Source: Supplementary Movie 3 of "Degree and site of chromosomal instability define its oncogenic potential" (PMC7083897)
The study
The authors made mice (CiMKi) in which Cre replaces the spindle checkpoint kinase Mps1 with weakened versions, to produce graded levels of chromosome segregation errors, and ask how these levels relate to tumour formation in the intestine.

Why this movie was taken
It is the control for scoring chromosome segregation live in organoids grown from colon adenomas. The organoid is CiMKi WT/WT;ApcMin/+;Villin-Cre: it keeps wild-type Mps1 and comes from a mouse carrying a mutant Apc allele. Movie 4 is the matching mutant (TA/TA). Nuclei and chromosomes are labelled with H2B-mNeon. Spinning disk confocal z-stacks (2.5 µm steps) were taken every 3 min; the printed clock runs from 00h 00m to 03h 57m. Both panels show the same organoid. Left: colour gives depth, from purple (bottom, 0 µm) to red (top, 47.5 µm). Right: maximum projection, where colour appears to follow brightness (not stated). Scale bar 25 µm.

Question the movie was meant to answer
When cells in this control organoid divide, how faithfully are their chromosomes separated?

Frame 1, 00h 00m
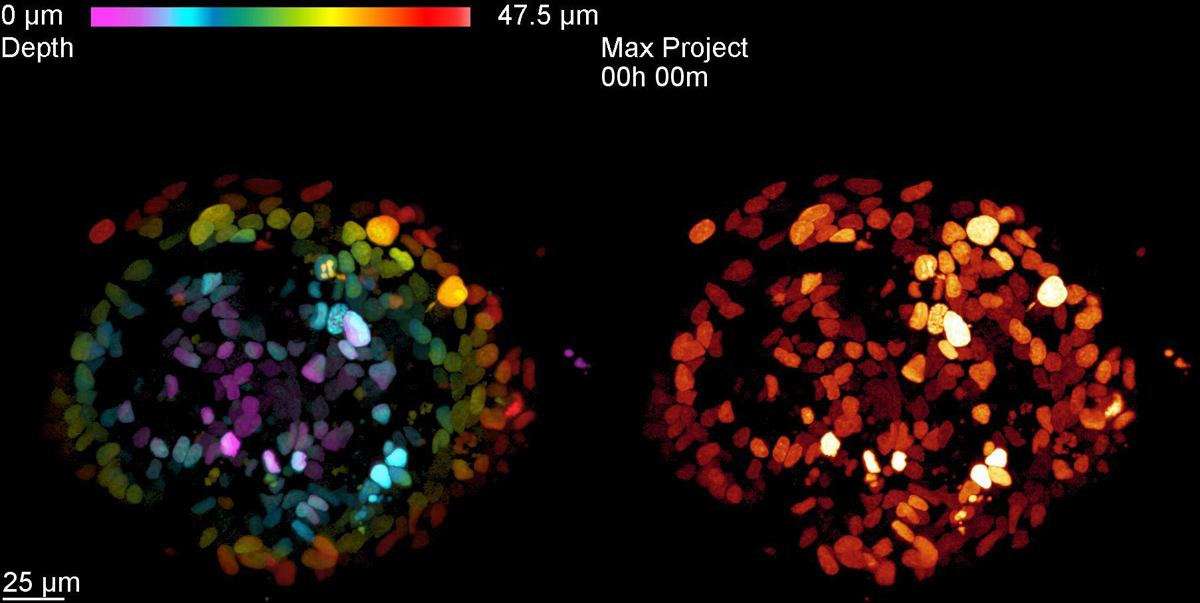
The system is a mouse colon adenoma organoid, probably a single epithelial sheet folded around a fluid-filled lumen. The deepest nuclei lie centrally and progressively higher ones toward the rim, as expected if the stack captures the lower bowl of a hollow cyst. Adenomas in ApcMin mice typically lose the remaining normal Apc allele, so β-catenin/Wnt signalling stays on and keeps cells cycling.

Wild-type Mps1 works at kinetochores not yet properly attached to the spindle: in other cells it sustains the checkpoint that holds off anaphase and limits lagging chromosomes (PMC2408436). H2B-mNeon marks chromatin, so lagging chromosomes, bridges or micronuclei should be visible. This control sets the baseline error level for the Mps1 mutant, though truncated APC can itself promote chromosomal instability in colon cells (PMC5856809).

At the start, most cells are in interphase, with smooth oval nuclei, but division is under way. One nucleus beside a large, very bright one has coarse, thread-like chromatin, probably prophase. At the side rim, near the top of the stack, another cell already holds irregular, condensed chromatin, probably past prophase. Two compact, roughly parallel masses about 11 µm apart, deep in the bowl, may be sisters in late anaphase or telophase; a single frame cannot confirm that. Small fragments nearby, some 15 µm higher and so toward the lumen, are probably dead-cell remains. Brightness differs greatly between interphase nuclei, probably reflecting uneven reporter expression as well as compaction, so brightness alone does not identify mitosis.

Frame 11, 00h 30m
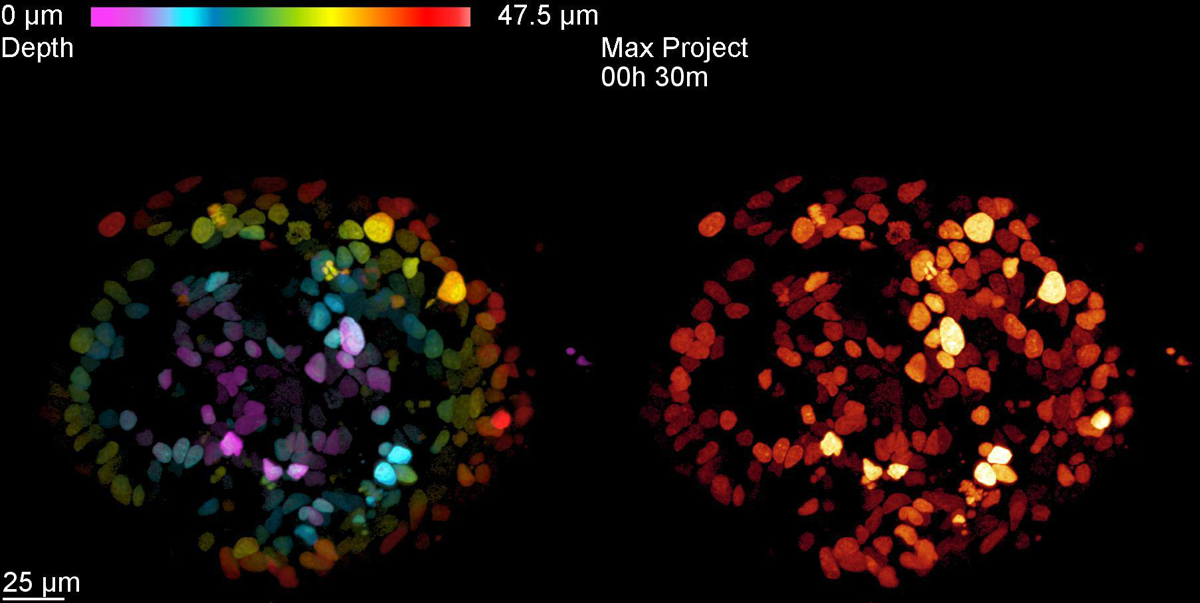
Wild-type Mps1 is present as one adenoma cell completes an apparently clean division. The cell with thread-like chromatin beside the large bright nucleus forms a compact, plate-like mass by 6–9 min, and its chromosomes are in two well-separated sets by 15 min, short trailing arms drawn in by 18 min. By 30 min these are two smooth nuclei. Attachments were probably completed quickly, silencing the checkpoint and freeing APC/C to trigger sister separation. I see no persistent bridge or lagging chromosome, but a brief laggard could fall between time points or be hidden by its bright neighbour.

The deep pair has broadened from compact bars into larger nuclei, supporting the earlier telophase reading. Meanwhile at least three more cells condense their chromatin: two along the upper rim, one of them now in a clumped ring typical of prometaphase, and one beneath the very bright pair, clumped by 18 min and narrowed to a plate-like mass by 24–30 min.

The condensed side-rim cell probably leaves mitosis. Its chromatin stays clumped until 15 min, then at 18 min is one smooth, compact body that enlarges from about 31 to 41 µm² as it dims, as a telophase daughter does when it decondenses. The cell lies within about 2 µm of the top of the stack, so its sister is probably out of view; faint chromatin appears beside it at 18 min. Collapse in a dying cell is less likely but not excluded.

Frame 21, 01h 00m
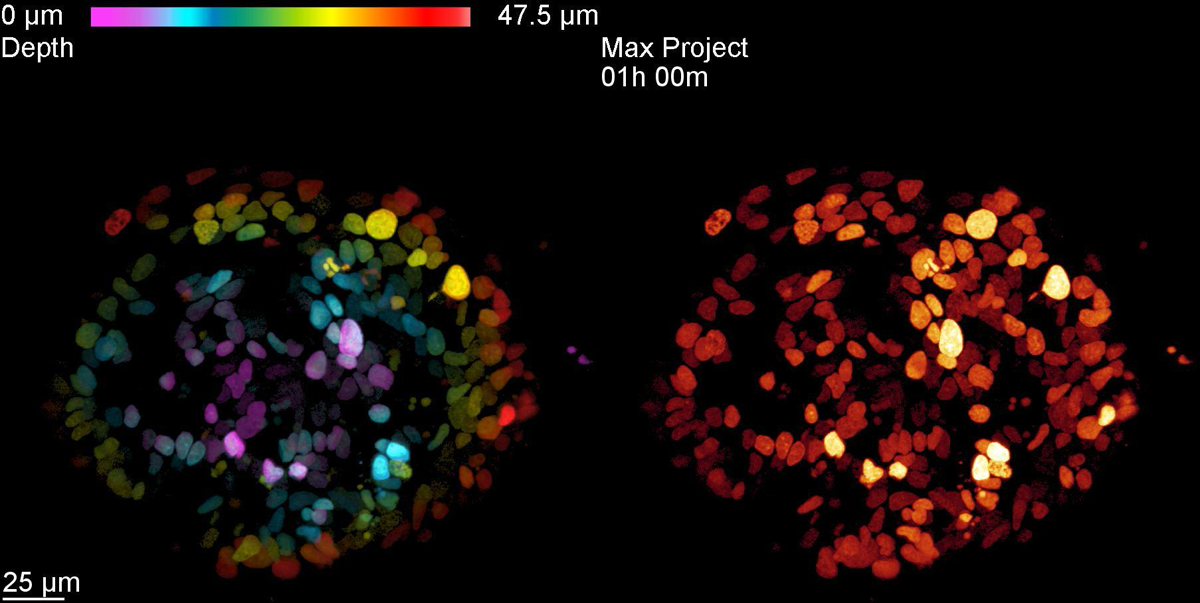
Three adenoma cells separate their chromosomes within a few minutes, while at least four others move towards mitosis. In the upper rim, the condensed chromatin beside a large interphase nucleus has become two masses by 36 min, and these swell into smooth nuclei by about 45–51 min, as expected when CDK1 activity falls and nuclear envelopes re-form. I see no persistent bridge or stray chromosome, though overlap could hide a small one. The ring-like prometaphase cell nearby probably divides along the viewing axis: by 33 min its ring is gone, and two chromatin bodies overlap at different depths, ending as neighbouring nuclei some 8 µm apart in height. The cell beneath the very bright pair also splits at 33 min. One sister slips behind a bright nucleus and dead-cell fragments surround the other, so I would not score it.

By 1 h, chromatin is coarse and spotted in that large upper-rim neighbour, in an outer-rim nucleus, in one next to the very bright pair and in one on the opposite flank, probably prophase condensation.

The compact side-rim nucleus elongates but neither shrinks nor fragments, which favours a living daughter over pyknosis. The bright lobes near the lumen persist unchanged and lie well above the nucleus they overlap, more like apoptotic remains than a mitosis.

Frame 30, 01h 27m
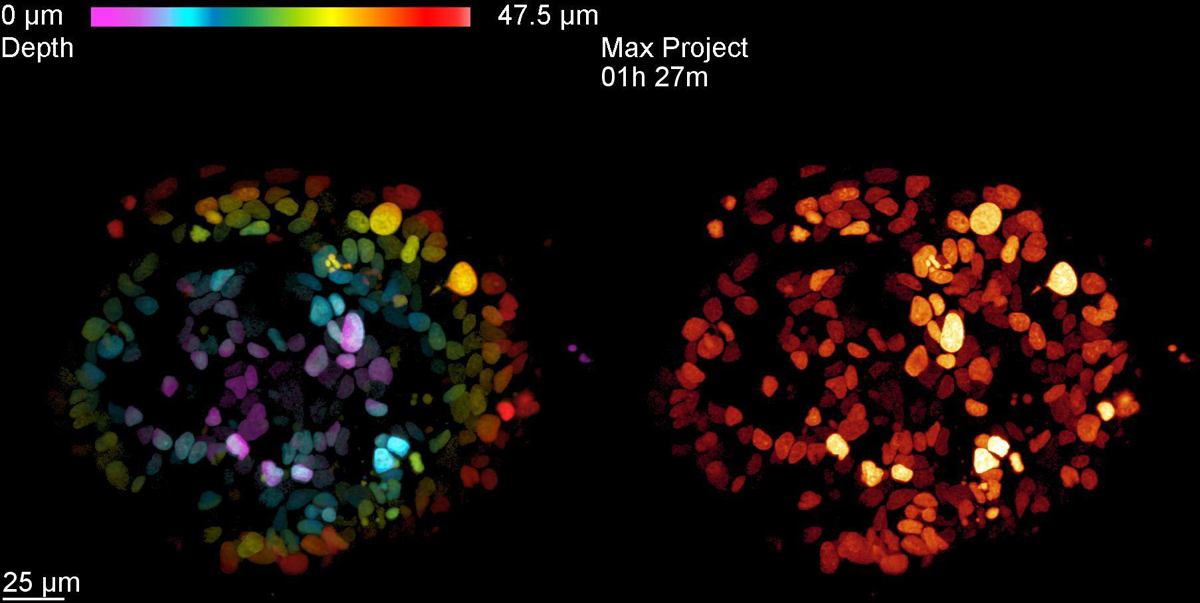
Five cells pass into anaphase within about ten minutes, each roughly 12–18 min after its chromatin first clumps at 1 h 03–1 h 06 min. The outer-rim cell goes first: at 1 h 15 min its two sets are parting with arms still trailing, and by 1 h 18 min they are about 11 µm apart with no visible bridge. A cell on the opposite flank forms a plate and separates by 1 h 18–1 h 21 min, one set overlying a large interphase nucleus. The upper-rim cell is still clumped at 1 h 18 min and splits by 1 h 21 min, so its checkpoint, sustained by Mps1, probably waited longer for the last kinetochores to attach. A dim cell between the large central nucleus and the rim turns its plate into two sets by 1 h 24 min.

The cell beside the very bright pair is less certain. One compact set moves away from the pair, while its sister is mostly hidden over a bright nucleus. At 1 h 18 min, finger-like chromatin projects from both sets into the gap, most simply trailing arms in early anaphase, as in the outer-rim cell; a laggard remains possible. It is no longer visible by 1 h 24 min, so I would leave this division unscored.

Beside the compact side-rim nucleus, a second bright body comes gradually into view at the top of the stack, consistent with its missing sister. The lobes near the lumen persist.

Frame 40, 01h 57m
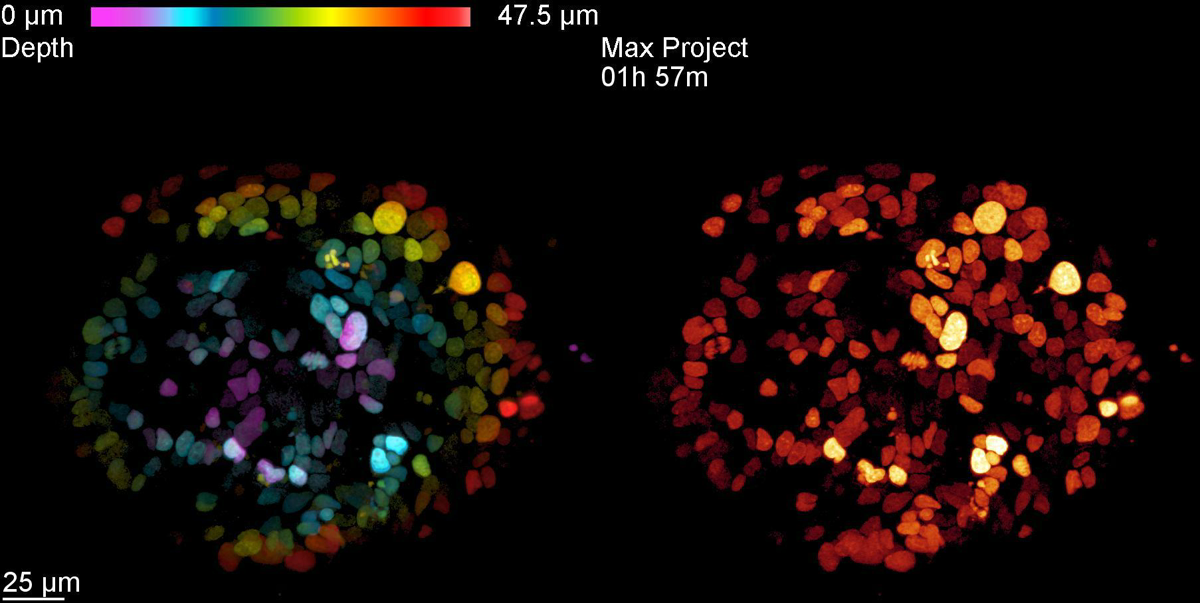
The cells that were dividing at 1 h 27 min leave mitosis, two others enter, and one interphase cell dies. The compact outer-rim and upper-rim chromatin masses swell into smooth nuclei, presumably as CDK1 targets are dephosphorylated and envelopes re-form. Beside the very bright pair, the displaced set also rounds into a nucleus, and a moderately bright nucleus emerging against the pair from about 1 h 33 min is probably its hidden sister. I see no clear micronucleus, but that does not rule out the earlier possible laggard.

In the row of nuclei above the former deep pair, one nucleus brightens around 1 h 30 min with chromatin packed along its edge and a dark centre, slides out of the row, and by 1 h 36–1 h 42 min has broken into smooth round bodies. Chromatin margination, shrinkage and fragmentation are the classic course of apoptosis.

A deep nucleus near the large bright central one is still smooth at 1 h 42 min, clumped by 1 h 45–1 h 48 min and elongated by 1 h 57 min, probably approaching metaphase. Its banding could reflect movement between z-slices, so I would not call misalignment.

On the opposite flank, a second cell mottles at 1 h 39 min, clumps by 1 h 42 min, holds a plate from about 1 h 48 min, and at 1 h 57 min has split into two parallel bands, early anaphase. Whether its sisters separate cleanly remains open.

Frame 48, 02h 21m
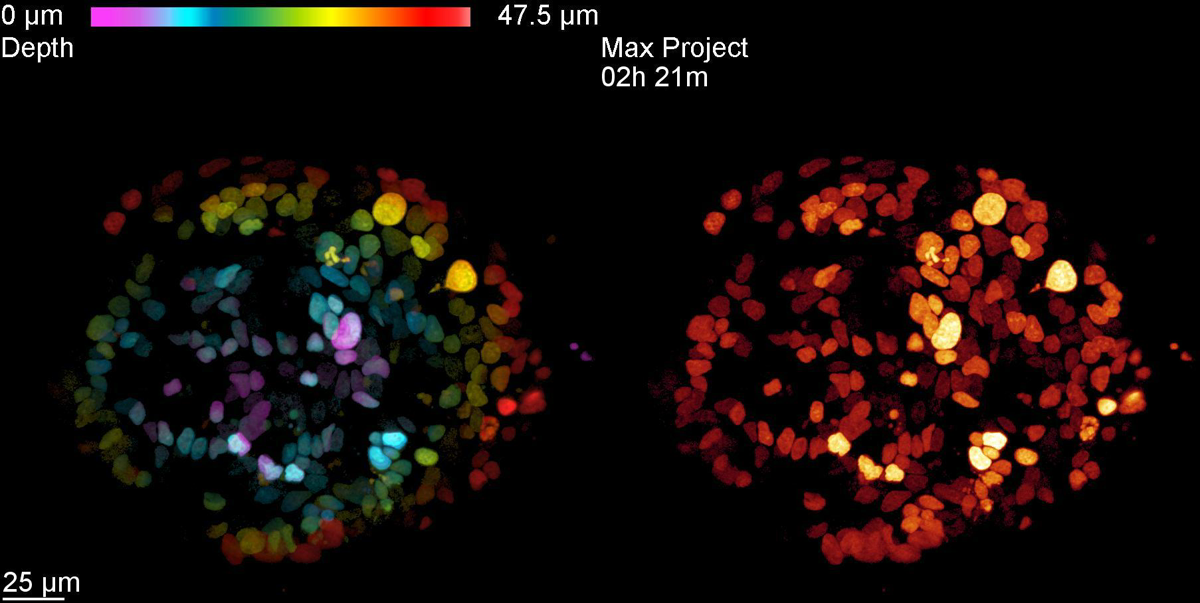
The deep cell beside the large bright nucleus completes its chromosome segregation, apparently cleanly. Its chromatin is still one elongated mass at 2 h 03 min. By 2 h 06 min it has become two compact sets about 12 µm apart, parted across the mass's long axis, so that mass was probably a metaphase plate, banding aside. APC/C presumably triggered cohesin cleavage within those few minutes, roughly 18–21 min after the chromatin first looked clumped. The sisters drift to about 14 µm apart and round up as they begin to decondense. One set is briefly lobed, but I see no bridge or detached chromosome.

The flank cell also segregates cleanly: its parallel bands are two compact sets about 13 µm apart by 2 h 00 min, with nothing visible between them, and they then round into nuclei. At the upper rim, a small compact chromatin body appears at 2 h 00 min and broadens into a smooth nucleus, probably one telophase daughter whose sister is hidden.

Near the bright side-rim nucleus, another cell enters mitosis: its smooth chromatin becomes spotted by 2 h 12 min and clumped by 2 h 15 min, and is now ring-like, probably prometaphase, when unattached kinetochores would keep Mps1 active. A dim cell close by appears to split at 2 h 21 min, too overlapped to score. The bright lobes near the lumen remain undivided.

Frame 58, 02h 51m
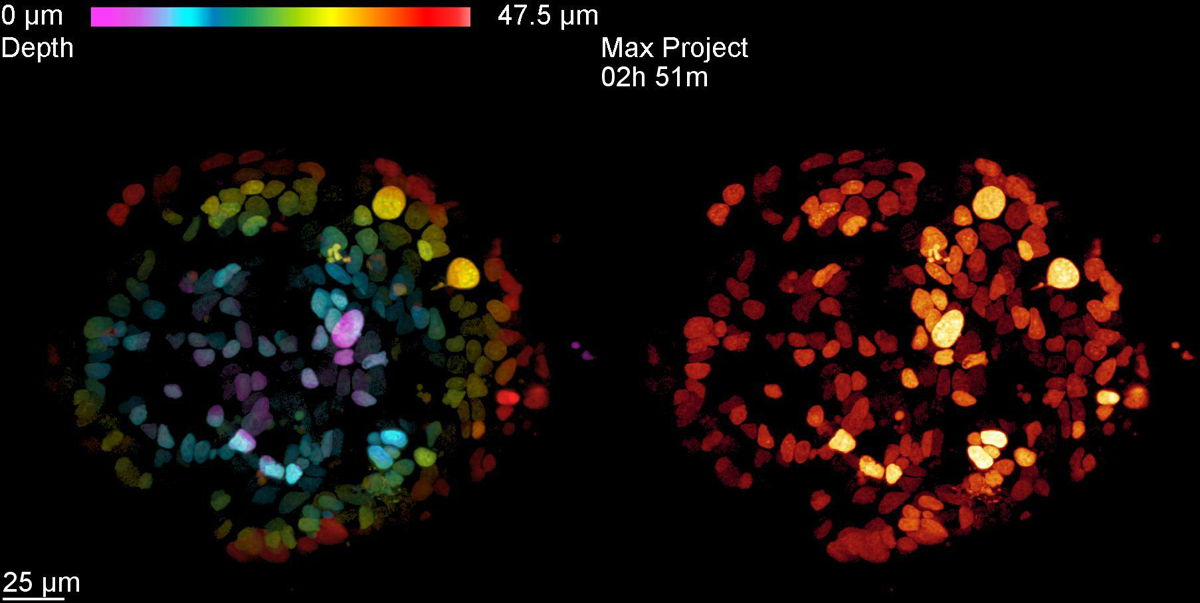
The ring-like prometaphase cell at the side rim satisfies its checkpoint and divides. Its chromatin is still a cluster of clumps at 2 h 30 min. By 2 h 33 min it is two facing sets with arms trailing toward each other, and by 2 h 36 min they are compact and about 11 µm apart, one against the bright nucleus that is itself probably an earlier daughter. Anaphase therefore began 15–18 min after first clumping, close to the deep cell's timing, so Mps1 signalling was probably silenced without a long arrest. Both sets persist as separate small nuclei at 2 h 51 min with no visible bridge or stray fragment, although the bright neighbour could hide one.

Below the large central nucleus, beside a smooth oval interphase nucleus, a cell probably begins to die. Its nucleus is smooth at 2 h 45 min; six minutes later it has shrunk from about 58 to 47 µm² and its chromatin is a bright rim around dark hollows, without the threads or clumps of the cells that divided. This matches the nucleus that fragmented after 1 h 30 min, although an odd prometaphase is not excluded. The largest round body left by that earlier death now lies about 10 µm higher than the row it came from, consistent with extrusion into the lumen.

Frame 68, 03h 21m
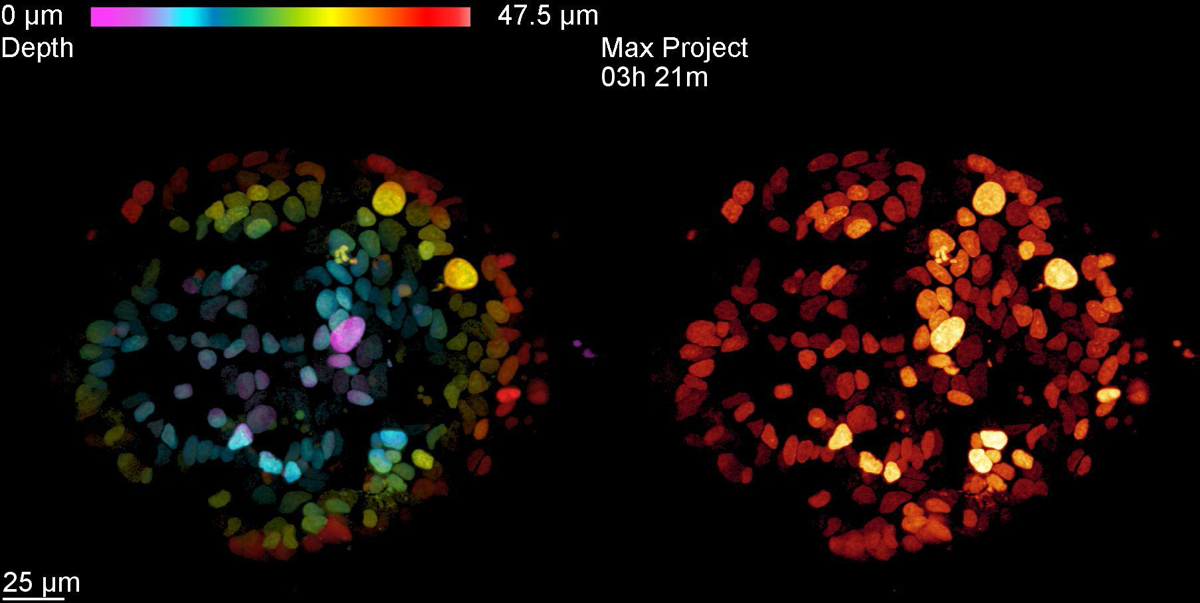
The cell below the large central nucleus is probably dying. At 2 h 54 min its hollow nucleus is drawn out into a tail, and at 2 h 57 min the chromatin is a ring pulled against the neighbouring oval nucleus, with a thin, branched fragment about 13 µm away. The ring breaks into curved pieces and collapses to a small, dense crescent by about 3 h 15 min, while the fragment shrinks to a sliver. Normal sister sets would be similar in size and would swell into nuclei, as in earlier divisions, but by 3 h 21 min neither has done so. Caspase-driven chromatin collapse and fragmentation fits best, although a highly unequal anaphase or death during mitosis remains possible. The fragment could also be unrelated debris, so I would not score this as a segregation error.

At the top of the stack, a cell on the upper side rim probably divides. Its faint chromatin condenses to a bent band by 2 h 54–2 h 57 min, and at 3 h 03 min one compact bar sits lower, then swells toward a smooth nucleus by 3 h 21 min. The other sister has probably left the imaged volume, so this division cannot be scored.

The deep sisters remain smooth and separate, and the lobes near the lumen persist, supporting apoptotic remains.

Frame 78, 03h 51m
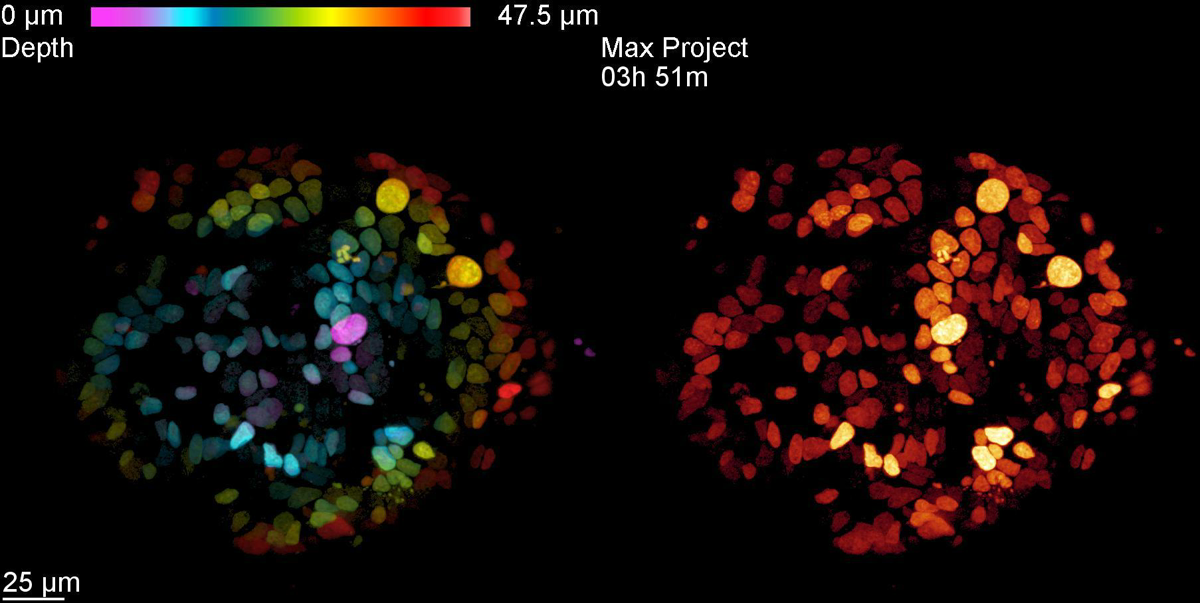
A dim cell on the opposite flank goes through mitosis and reaches anaphase. Its elongated nucleus is smooth at 3 h 21 min, mottled with dark gaps by 3 h 27 min and clumped by 3 h 33 min. The clumps gather into a plate by 3 h 42–3 h 48 min, and at 3 h 51 min two sets are parting, one against a brighter neighbour, with faint chromatin still near one edge of the gap. Anaphase thus comes about 18 min after first clumping, like the earlier divisions, so again Mps1 signalling was probably silenced without a long arrest. Whether the sets come apart cleanly is still open.

The body left beside the oval nucleus below the large central one changes from a crescent to a small, smooth oval by about 3 h 36 min and then hardly grows. It stays near 20–25 µm², about a third of the original nucleus, and no matching sister appears. A daughter leaving mitosis would be expected to swell, so a compact apoptotic remnant remains more likely, though survival of an abnormal small nucleus is possible. The separate sliver remains a small speck, and I would leave this event unscored.

Two closely apposed nuclear halves at the lower side rim keep their spacing, fitting settled daughters or a cleft interphase nucleus. The large bright nuclei stay whole and the lobes near the lumen persist.

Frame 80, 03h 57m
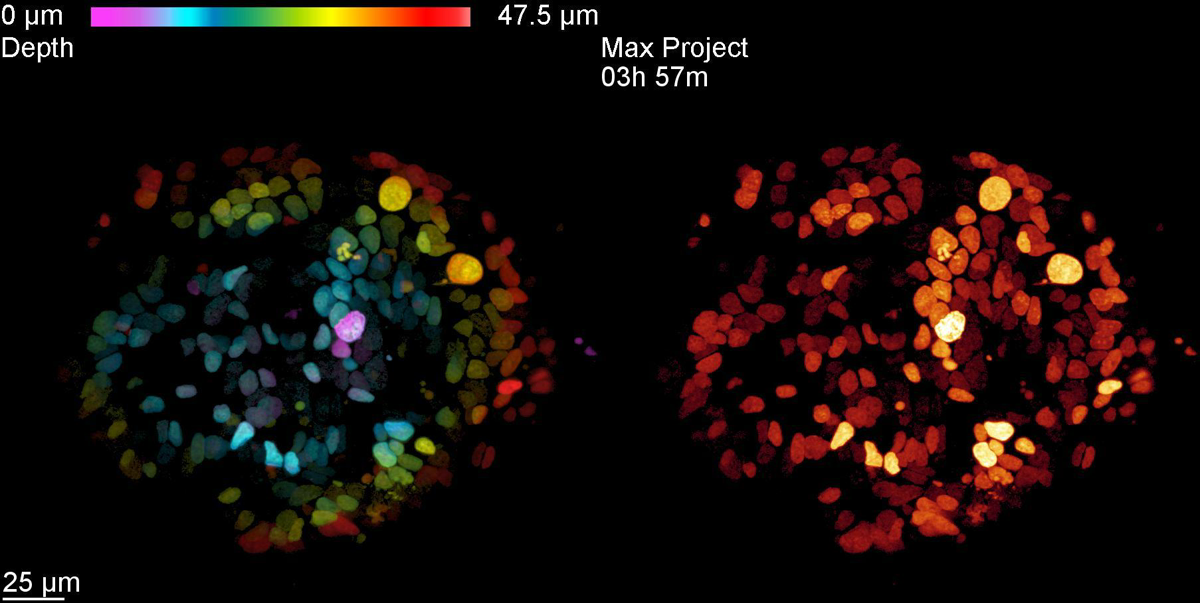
The large, deepest central cell probably enters mitosis as the movie ends. Its chromatin is fairly even at 3 h 51 min, mottled by 3 h 54 min, and coarse and bright with dark gaps by 3 h 57 min, while the nucleus becomes rounder and its projected area falls from about 113 to 99 µm². The same speckling preceded the earlier divisions, so this is probably prophase, with rising CDK1 activity and condensin packing the chromosomes. A shift between z-slices could add texture, but the neighbouring nuclei stay smooth. No plate or sister sets have formed, so Mps1's checkpoint has yet to be tested here. The nucleus's size could reflect replicated G2 DNA or extra chromosome sets; H2B brightness alone cannot tell.

On the opposite flank, the dim anaphase finishes without a visible bridge: by 3 h 54–3 h 57 min one compact set stands clear, and its sister has merged in projection with the brighter neighbour. Just below the central cell, the small smooth body persists without swelling, so its event stays unscored. This wild-type-Mps1 organoid therefore shows mostly clean segregation where anaphase can be followed, though crowding and 3 min sampling could hide small errors.

